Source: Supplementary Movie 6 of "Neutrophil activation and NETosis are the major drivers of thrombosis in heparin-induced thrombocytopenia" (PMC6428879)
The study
HIT is an immune reaction to heparin, mediated by antibodies against heparin/platelet factor 4 complexes. The authors use patient samples, microfluidic channels and mice to examine how neutrophils and platelets respond to these immune complexes.

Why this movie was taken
It tests human neutrophils without added platelets. The on-screen label reads "Purified Netrophils + KKO" (sic). KKO is a HIT-like monoclonal antibody. Neutrophils in autologous plasma were incubated with KKO plus heparin at 37 °C for 1.5 h, then perfused through a P-selectin-coated microchannel at 67 dyne/cm2 and 37 °C for up to 30 min, filmed by fluorescence microscopy. Single panel, one colour (red on black). Stains in this experiment were anti-CD15 (neutrophils), Hoechst (DNA), Sytox green (extracellular DNA) and anti-CitH3 (citrullinated histone H3); which one the red shows is not stated. No scale bar or clock is visible in the frames seen; frame interval and flow direction are not given.

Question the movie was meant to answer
What happens to the fluorescent signal in the channel over time when purified neutrophils exposed to KKO plus heparin flow through it?

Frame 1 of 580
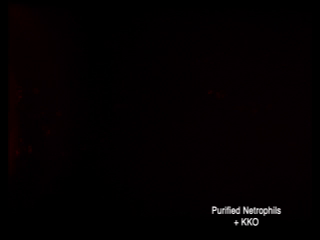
The system is human neutrophils in plasma, pre-activated and then flowed over a surface that mimics inflamed vessel wall. KKO binds platelet factor 4/heparin complexes, and the resulting immune complexes can engage the neutrophil Fc receptor FcγRIIA. Known responses to this kind of stimulation include degranulation, integrin activation and NETosis, in which histone H3 is citrullinated, chromatin decondenses and DNA webs are expelled. Immobilised P-selectin captures neutrophils through PSGL-1 and adds its own activating signal. At 67 dyne/cm2, well above typical venular stress, capture is demanding: selectin bonds must form fast, and integrins or clumping probably have to reinforce them. Without added platelets, PF4 probably comes only from plasma or residual platelets, so the test is whether neutrophils can still respond, adhere and build up.

At the start the channel is nearly bare. Only a few faint specks, clustered toward one end with a small pair further along, stand out, and most of the surface has no detectable signal. These could be early-arrested neutrophils, small aggregates or DNA-bearing material; because the stain is unstated, the signal cannot separate intact cells from NETs. The diffuse glow at the edge may be background. No strands or large aggregates are visible, so accumulation has barely begun.

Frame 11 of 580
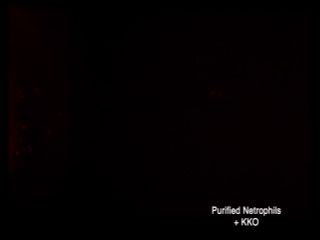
Neutrophil-derived material is being captured on the P-selectin surface one particle at a time. Within the existing cluster, one new spot emerges late in the interval, brightens and is still in place at the end. It probably marks a fresh arrest, although gradual stain uptake by something already attached would look the same. The original spots mostly hold their positions under flow, so their attachments withstand this shear. That fits firm adhesion better than fast rolling: PSGL-1–P-selectin bonds make the first contact, and activated integrins probably reinforce them, but the movie does not show which molecules hold. The distant pair creeps away from the cluster by roughly half a spot's width while the cluster stays put, so it is moving on the surface, as slow rolling or bond slippage would do.

No spot visibly grows into an aggregate or extends a strand, so there is no sign yet of NET-like spreading, and most of the surface remains bare.

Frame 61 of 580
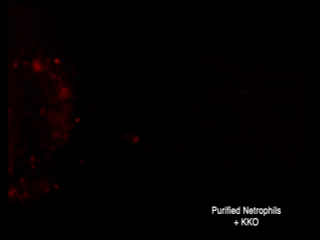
Scattered arrests give way, across one break in the record, to a large clumped mass of neutrophil-derived material. Until then most spots near the channel inlet hold their places; the newly arrested one slips a short way downstream and then sticks, and the distant pair creeps on and separates slightly. Just before the break a bright elongated body enters at the upstream edge, an early sign of larger material arriving. The next image, taken at lower brightness, already shows the mass, with a curved leading edge and a small clump ahead of it, and recovered brightness then reveals the rest.

The distant pair jumps farther in that single step than it had crept in all the preceding frames, so time was probably skipped. The sudden appearance therefore says little about how the mass formed: preformed aggregates, assembled during the KKO/heparin incubation or upstream, and capture of many single cells during the gap are both possible. Activated integrins or released chromatin could be holding it together, but its mix of spots and haze cannot show whether this is cells, NETs or both.

The pair's direction of travel suggests flow away from the inlet cluster, with bonds that slip or stretch.

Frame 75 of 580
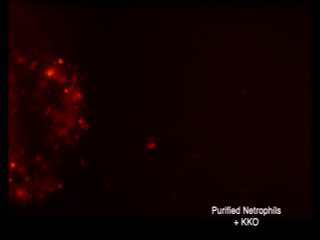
The neutrophil-derived mass is now creeping down the channel as a loosely bound, deformable body, while some particles around it stay anchored. Its brightest patch and curved front advance gradually, with a larger step at the end. The clump ahead moves the same way and its two parts swing into a new orientation, as if it were pivoting or rolling on a weak attachment. Several small spots at the margins and the distant pair hardly move, so this is not just a shift of the whole view.

The mass is therefore probably held together better than it is held to the wall: selectin bonds may break and re-form under shear while integrin- or DNA-mediated links keep its parts joined. This supports arrival from upstream, but creep this slow does not explain its sudden appearance, making a faster slide or a cut more likely.

The brightening includes the background, so it probably reflects camera or display settings rather than NET release. No strands are resolved.

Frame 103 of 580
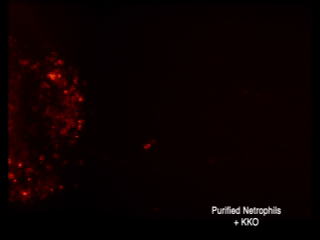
The neutrophil-derived mass is packing up behind a stalled front rather than travelling as one body. Bright particles in its trailing, lower part keep creeping downstream, while most spots along the curved front barely advance and the outermost part of one doublet there swings back toward the mass. The front is therefore probably held by stronger or more numerous attachments, such as integrins or DNA, while weaker bonds behind it slip. The brightest patch also draws out slightly downstream, which fits a deformable aggregate under shear.

The clump ahead stops advancing and turns. Its larger part swings back toward the mass while its smaller part swings downstream, so the pair goes from lying across the channel to lying obliquely along it. Opposite movements of the two ends mean pivoting about a contact between them rather than rolling; flow could be aligning it. A faint particle beyond it keeps drifting downstream, while the distant pair nearly holds.

The sharper grain early on and the general dimming at the end are probably imaging changes, so they do not show chromatin rearranging or material leaving. No strands are resolved.

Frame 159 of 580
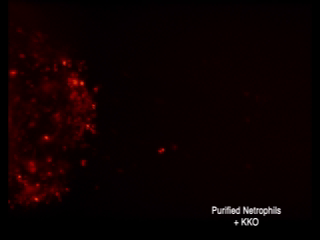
The stalled front gives way, and more neutrophil-derived material fills in behind it. For most of the interval the mass barely moves, while a patch brightens at its upstream edge. Then, in the last step, the front, including its brightest patch, shifts downstream, and the dark interior fills with haze and new bright spots. Incoming cells or aggregates probably add load until adhesive bonds at the front slip, though a time cut could also make slow creep look abrupt. The softer new spots may lie above the focal plane, hinting at layering. The front stays clustered as it moves, so internal links again appear to outlast wall attachments.

The clump ahead creeps on and its two parts separate, correcting my reading of a fixed local tether: its bonds slip or stretch. A faint particle beyond keeps drifting, while the distant pair nearly holds, so the whole view has not shifted. No strands are resolved; haze alone cannot establish NETs.

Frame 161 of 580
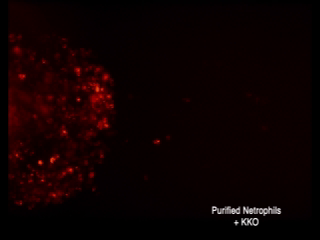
The neutrophil-derived mass has advanced and reorganised across a single step, then holds still. Its curved front lies further downstream and carries more discrete bright particles, with new spots along its flank and more haze at the upstream edge. Few individual particles can be matched across the step, so simple sliding does not explain it. Some material probably arrived from upstream while older parts slipped or rearranged. The distant pair advances about as far in this step as in all the frames since the mass appeared, so a skipped stretch of time is likely and the change need not have been abrupt. The upstream haze fits material stacked above the focal plane.

The clump ahead shifts sideways and slightly back toward the mass, with its parts a little closer. This weakens my reading of steady downstream slippage. A stretched tether may have recoiled, or the growing mass may be diverting local flow around itself. A faint particle also appears in the open channel ahead, perhaps shed from the mass or newly captured. No strands are resolved, so the growth cannot be assigned to cells or NETs.

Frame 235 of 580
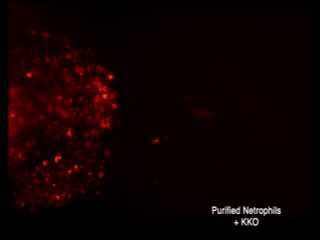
The neutrophil-derived mass keeps compacting behind a slow front while large, loosely held bodies pass down the channel. Particles inside the mass and along its lower flank creep downstream further than most of the leading rim, so material still packs into a better-anchored front. Haze at the upstream edge brightens by about a quarter while the middle of the mass and the open channel hardly change, so more material is probably arriving from behind and stacking out of focus.

Two blurred bodies then appear. One is first seen already well downstream and soon leaves at the far end. The other comes into view at the rim of the mass and drifts on downstream, ending as an elongated, two-lobed body. It was therefore either shed from the front or carried over the top of it; the frames cannot tell which. Its lobes could be two cells or small aggregates still joined. Their blur suggests a position off the focal plane, and slow motion could mean rolling on the opposite wall.

The clump ahead first creeps forward, then slips back while fainter particles keep drifting, strengthening the idea of an elastic tether recoiling, or of altered local flow. No strands are resolved, so DNA links remain a guess.

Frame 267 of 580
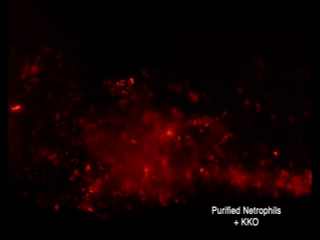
The view changes completely in one step, from a compact, rounded mass to a sprawling deposit, and what happened between is not recorded. A hazy core now lies further along the channel, sparse particles occupy the upstream side, and a broad, clumpy band runs from the core to the downstream end. No particle of the old mass, nor the clump ahead or the distant pair, can be recognised afterwards. This is therefore a long skip in time or a different field of view; a similar flow assay from related work recorded several fields (PMC9441824). If the field is the same, the mass may have given way and been drawn out by shear, or been buried by new arrivals.

Afterwards the core and band keep their positions under flow, so they are firmly attached, while a small particle in the open lane upstream moves steadily downstream and the loose cluster beside it creeps. The brightening and dimming affect the whole view and do not show stain uptake or loss.

The band is the first elongated structure here. It fits aggregates linked by DNA, but also cells joined by integrins. The haze could be thick, out-of-focus material or decondensed chromatin, so NETs remain a guess.

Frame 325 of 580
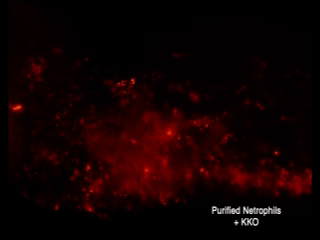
The neutrophil-derived deposit resists flow as an anchored body, while weakly held material creeps past it. Its hazy core, the tail and the bright granular cluster along its flank keep their positions throughout, so they are firmly attached. In the more open lane alongside, two small particles upstream drift steadily downstream, one about two to three times as far as the other, the loose cluster near them advances much less, and several specks beyond the core also shift. This range of speeds at the same time fits differences in bond number: small particles may roll on a few selectin bonds, while the core probably has many contacts, perhaps integrin- or DNA-reinforced. Differences in height above the wall could also contribute.

A faint body stretched along the flow appears in the open lane at the end, probably a passing cell or aggregate blurred by motion. The core gains no clear new material and no fresh strands extend from it, so retention, rather than growth or visible NET release, dominates here.

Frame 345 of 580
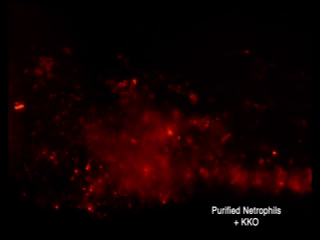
The deposit keeps its hold while loosely bound material at its upstream margin slips once and then stops. Early in the interval, the loose upstream cluster and the small particle beside it step downstream together by a similar amount, and the bright elongated particle nearest the inlet side advances only slightly. Afterwards all three stay put. Stop-and-go movement like this fits a group of selectin bonds failing and others soon catching, but a skipped stretch of time followed by near-still frames would look the same.

The stretched body in the open lane leaves its earlier position in that same step. A faint streak then appears farther downstream and stays there, becoming more compact. It may be the same cell or aggregate arresting on P-selectin, though its identity cannot be traced.

The core and tail barely move, so their multiple contacts still outlast this shear. One bright spot within the core softens, probably through a focus or stacking change. No growth or new strands are visible, leaving NET release unresolved.

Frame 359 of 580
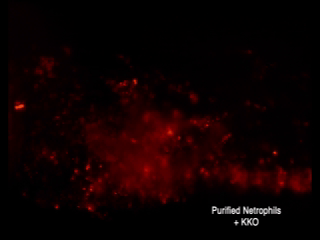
The deposit is essentially at rest under flow: the hazy core, its bright spots, the granular flank and the tail hold their positions. Its bonds therefore still carry the drag, with no sign of a new slip building up.

Only material in the more open lane yields, and barely. The loose upstream cluster, the compact streak farther down and a few specks beyond the core end very slightly downstream, while the core beside them does not move, so this is not a drift of the whole view. The streak is thus not fully arrested, and the halt I described for the upstream cluster was probably only a slowdown. Creep this slow fits occasional failure and replacement of single adhesive bonds, such as PSGL-1–P-selectin, or stretching of a tether.

A spot within the core sharpens and softens again, probably through focus, and the slight overall dimming is not loss of material. No arrival, shedding or new strand is visible, so retention continues and NET release remains unresolved.

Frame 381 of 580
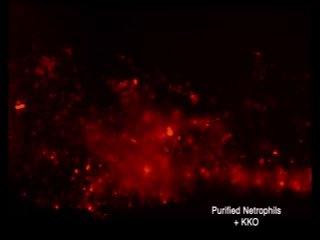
The deposit stays anchored under flow and nothing in it visibly grows or moves. The core, granular flank and tail keep their positions, so the existing contacts still carry the drag.

One bright body within the hazy core looks larger and drop-shaped at the end, but it does so in the single image in which the whole view brightens. Its peak is already at the limit of the display while its dimmer surround is lifted, so the apparent growth is a brightness effect. It gives no evidence of a cell settling there, swelling or taking up stain, and the brighter haze is likewise not evidence of chromatin release.

The change that is real lies in the open lane, where the streak creeps, makes a short step downstream midway, then slows again, while the upstream cluster barely moves. Its hold is intermittent, as expected if a few selectin bonds break and others catch. Weakly bound material thus keeps yielding beside a deposit that does not, and no strands are resolved.

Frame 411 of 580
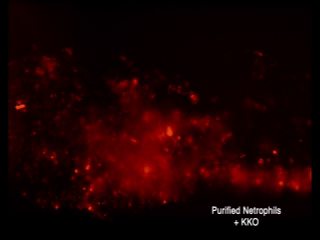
The deposit stays anchored and does not visibly grow. Its hazy core, granular flank and tail keep their positions under flow, so its contacts continue to carry the drag. This persistence fits many parallel bonds, probably selectin contacts reinforced by integrins or DNA, where the loss of a few does not release the whole.

The drop-shaped body in the core shrinks to a small point and then regains its size and shape, exactly in step with dimming and recovery of the whole view. This confirms that its size follows display brightness and not cell swelling or chromatin release.

In the open lane, the upstream cluster and the streak shift barely if at all, so the weaker attachments are also holding for now. Some particles above the core soften without leaving, probably a small focus change. With no arrival, shedding or new strand visible, retention dominates and NET release remains unresolved.

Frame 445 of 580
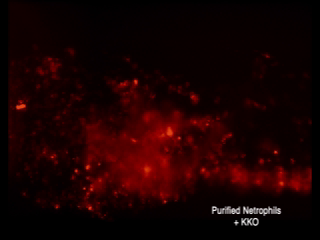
The deposit remains anchored, while weakly held particles in the open lane resume slow downstream creep. The core's bright bodies, granular flank and tail keep their positions. Meanwhile the streak, far out in the lane, drifts steadily and covers the greatest distance; a speck above the core and the loose upstream cluster move less, and the bright elongated particle nearest the inlet hardly shifts. The pause in the previous note was therefore temporary for some of this material.

Movement is gradual rather than stepwise, which fits slow rolling or repeated replacement of single bonds, such as PSGL-1–P-selectin, more than sudden detachment. Motion is greatest away from the deposit, perhaps because the mass slows flow close beside it or because particles near it share more links; the frames cannot separate these.

The sharper, straight upstream edge of the haze is probably a compression effect, not a fibre or chromatin front. No arrival, shedding or new strand is visible, so NET release remains unresolved.

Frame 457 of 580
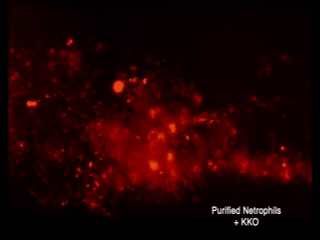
Across one break in the record the deposit slips and deforms, and a large round body appears on its outer flank. The core and granular flank have moved a short way downstream, while upstream particles in the open lane have moved two to three times as far. The tail has swung across the channel toward the open lane, by more than the round body's own width at its far end; the core has shifted that way much less and the upstream flank hardly at all. A moved view would shift everything equally, so the deposit is probably bending about its better-held upstream part. How fast is unknown, because time was probably skipped. Its anchoring was therefore not permanent. The core also shows new bright patches, perhaps newly captured or rearranged cells or a change of focus.

The round body, about twice as wide as typical compact particles, then creeps downstream past held neighbours, with a larger step near the end. Its independent motion fits a weakly bound cell or aggregate rolling on selectin bonds. Its smooth outline and strong signal could mean a swollen, dying neutrophil, but a saturated, compact aggregate is equally possible. After the break the tail drifts slightly back.

The core's brightening and fading follow the whole view, so they do not show chromatin release. No NET strand is resolved.

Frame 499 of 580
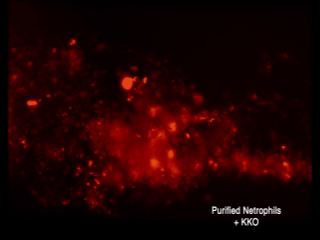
The large round body rolls or slides along the deposit's outer flank until it meets a small group of held particles, and there it nearly stops. Its creep is uneven, quicker early and slowest at the end, while those particles stay put. Its outline now runs into theirs, so it may be contacting them, although overlap at different depths would look the same. If they touch, already anchored material is acting as a brake and probably a secondary capture site, through cell–cell bonds such as PSGL-1–L-selectin or through integrins or DNA. The body neither bursts nor sheds strands, so nothing supports my idea of a dying cell.

The core holds against the flow but inches across the channel toward the open lane. Its upper and lower bright bodies shift by nearly the same small amount, so it moves as a block and shows no compaction. The tail, which first drifted the other way, returns with it, while the nearest part of the upstream flank and the particles near the inlet hardly move sideways. This again suggests bending about a better-held upstream part. Upstream particles drift a little downstream while the streak barely moves. Net growth is not evident, and NET release remains unresolved.

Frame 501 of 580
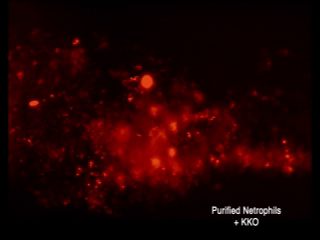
Across one break the large round body leaves its brake and the tail swings again. The body lies nearly two of its own widths further downstream, far more than anything near it has moved. The group's lower spot stays where it was, other small particles now lie just behind the body, and it covers the place of the group's furthest member, so the contact I proposed as a capture site was at most temporary. Any bonds there, or on the P-selectin beneath, probably failed under drag. The body keeps a smooth, round outline, without a visible tether or rupture.

In the same step, upstream particles advance modestly and the core's bright bodies barely shift, while the tail moves across the channel toward the open lane, further the further it lies from the core. It behaves as a connected, flexible body held at its upstream end. The core's upstream haze gains a brighter patch, and a faint particle along the lower margin moves downstream and inward. So many simultaneous, unequal moves after stillness suggest skipped time rather than a sudden surge. Along the flow the ranking holds: isolated bodies slip most, the multiply bonded deposit least. No NET strand is resolved.

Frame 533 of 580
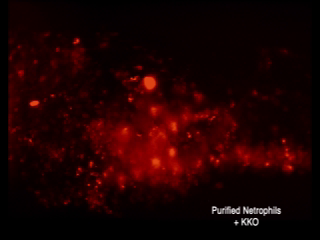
The large round body is caught again by weak attachments: after its jump it creeps slowly downstream and slightly inward toward the core, a little faster at the end, while the held group behind it does not move. Its outline changes from an upright oval to a rounder, lopsided shape with a flattened trailing corner. This could be an uneven body turning as it rolls on P-selectin, or deformation where a rear contact resists the drag; because its signal is saturated, I can't separate these.

The core's bright bodies and the tail stay essentially in place, so the deposit still carries the load. Within the upstream haze, one diffuse patch gradually gains a compact bright spot while its neighbours do not. A cell or small aggregate is probably settling or turning into focus there, though local stain uptake is possible. Upstream particles and the faint one along the lower margin drift only slightly. No shedding or strand is visible, so NET release remains unresolved.

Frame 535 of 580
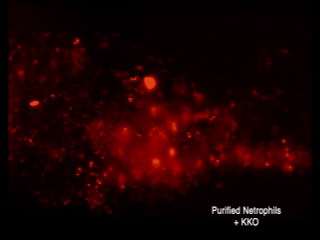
The deposit and the weakly held material around it stay in place over this very short interval, so existing attachments carry the drag without a visible slip. The core's bright bodies, the tail, the upstream particles and the held group behind the large round body all keep their positions.

The round body also stays put, but its outline becomes slightly more slanted, with the trailing side cut away obliquely. This continues the lopsidedness of the previous note and could be slight turning or shear deformation around a rear contact. Because its signal is saturated and the whole view dims, part of the change may only be its dimmer edge dropping out.

The compact spot in the upstream haze shrinks in step with that dimming but remains in place, so whatever settled or came into focus there has probably not left. The fainter haze is not evidence of chromatin loss, and NET release remains unresolved.

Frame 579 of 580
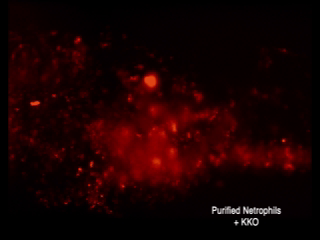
The deposit stays anchored to the end of the movie: its hazy core, granular flank and tail keep their places, so the contacts formed after the last slip still carry the drag. The upstream particles shift downstream only slightly. The large round body barely moves and changes outline without shedding material, consistent with slight turning on a weak attachment.

Two compact spots in the core, including the one in the upstream haze, fade into diffuse glow. Because one recovers briefly midway while its neighbours hold still, this is probably focus or image quality rather than cells leaving, and it weakens my suggestion that something had settled in the haze.

Across the movie, neutrophil-derived material builds up without added platelets, and the final deposit holds under high shear for long stretches. Its largest rearrangements fall in single image steps where time was probably skipped or the field changed, so their speed and course are unknown. The coherent swings of the tail still fit a connected aggregate, probably joined by integrins, DNA or both. No NET strand is resolved and the stain is unstated, so NET release remains unproven here.

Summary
Human neutrophils bind heparin/PF4 immune complexes through Fcγ receptors. FcγRIIA is implicated, though its share relative to other Fcγ receptors on neutrophils is unsettled (PMC12436214). In other work such antibodies drive NETosis. Immobilised P-selectin captures these cells through PSGL-1. No clock is shown, so times are frame numbers.

The channel starts nearly bare (frame 1), with a fresh arrest by about frame 10. A clumped mass is present from frame 58, after a break in which a distant pair of particles also jumps, so time was probably skipped. The mass creeps, packs behind a slow front and advances, partly across further breaks (73–160), then compacts until 243. At 244 the whole view changes to a hazy core with a clumpy tail. No earlier particle can be matched, so this is a long skip or another field, and no collapse was seen. The deposit then holds almost motionless, shifts and bends across breaks at 445–446 and 500–501, and holds to 579, while isolated particles keep creeping.

Material with many contacts therefore probably resists shear, while single bodies on few bonds slip. Whether the internal links are integrins, DNA or both is unknown.

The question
The signal rises from a few specks to a large, persistent deposit. Frames 1, 159, 345 and 579 show this: bare surface, compact mass, core with tail, and retained deposit. The movie therefore answers the question clearly for accumulation and retention without added platelets, provided the field is the same across frame 244. The apparent steps are largely gaps in the record, and brightness changes are often global, so neither gives a growth rate.

It answers only partly what the signal is. The stain is unstated and no strand is resolved, so intact cells, NETs and mixtures remain possible. It cannot show that KKO is the cause, because no untreated control appears here, nor that residual platelets are absent.

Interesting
1. The tail swings across the channel toward the open lane at 445–446 and again at 500–501, drifting partly back in between. The movement grows with distance downstream, while the upstream flank hardly moves sideways. This rules out a simple stage shift and fits a flexible, connected body held at its upstream end. I am confident of the movement, less of the cause. Tracer beads would map the flow; DNase or integrin blockade would test the links.

2. A large, smooth, round body, about twice as wide as typical compact particles, creeps along the deposit's flank, slows at held particles, lies nearly two widths further on after the break at 500–501, and slows again. It may be a compact aggregate or swollen cell on intermittent bonds. The motion is fairly certain, its identity not. Unsaturated CD15 and Sytox imaging, with PSGL-1 blockade, would help.

3. In the same paper's DNA-labelled channel movies, including one of purified neutrophils, the signal draws out into long strands along the flow that are plain at this image size. Here it stays granular and hazy throughout. The marker may therefore lie mainly on cells, such as CD15, so missing strands would not mean missing NETs. Confidence is moderate. Imaging CD15 and extracellular DNA together in one field would settle it.

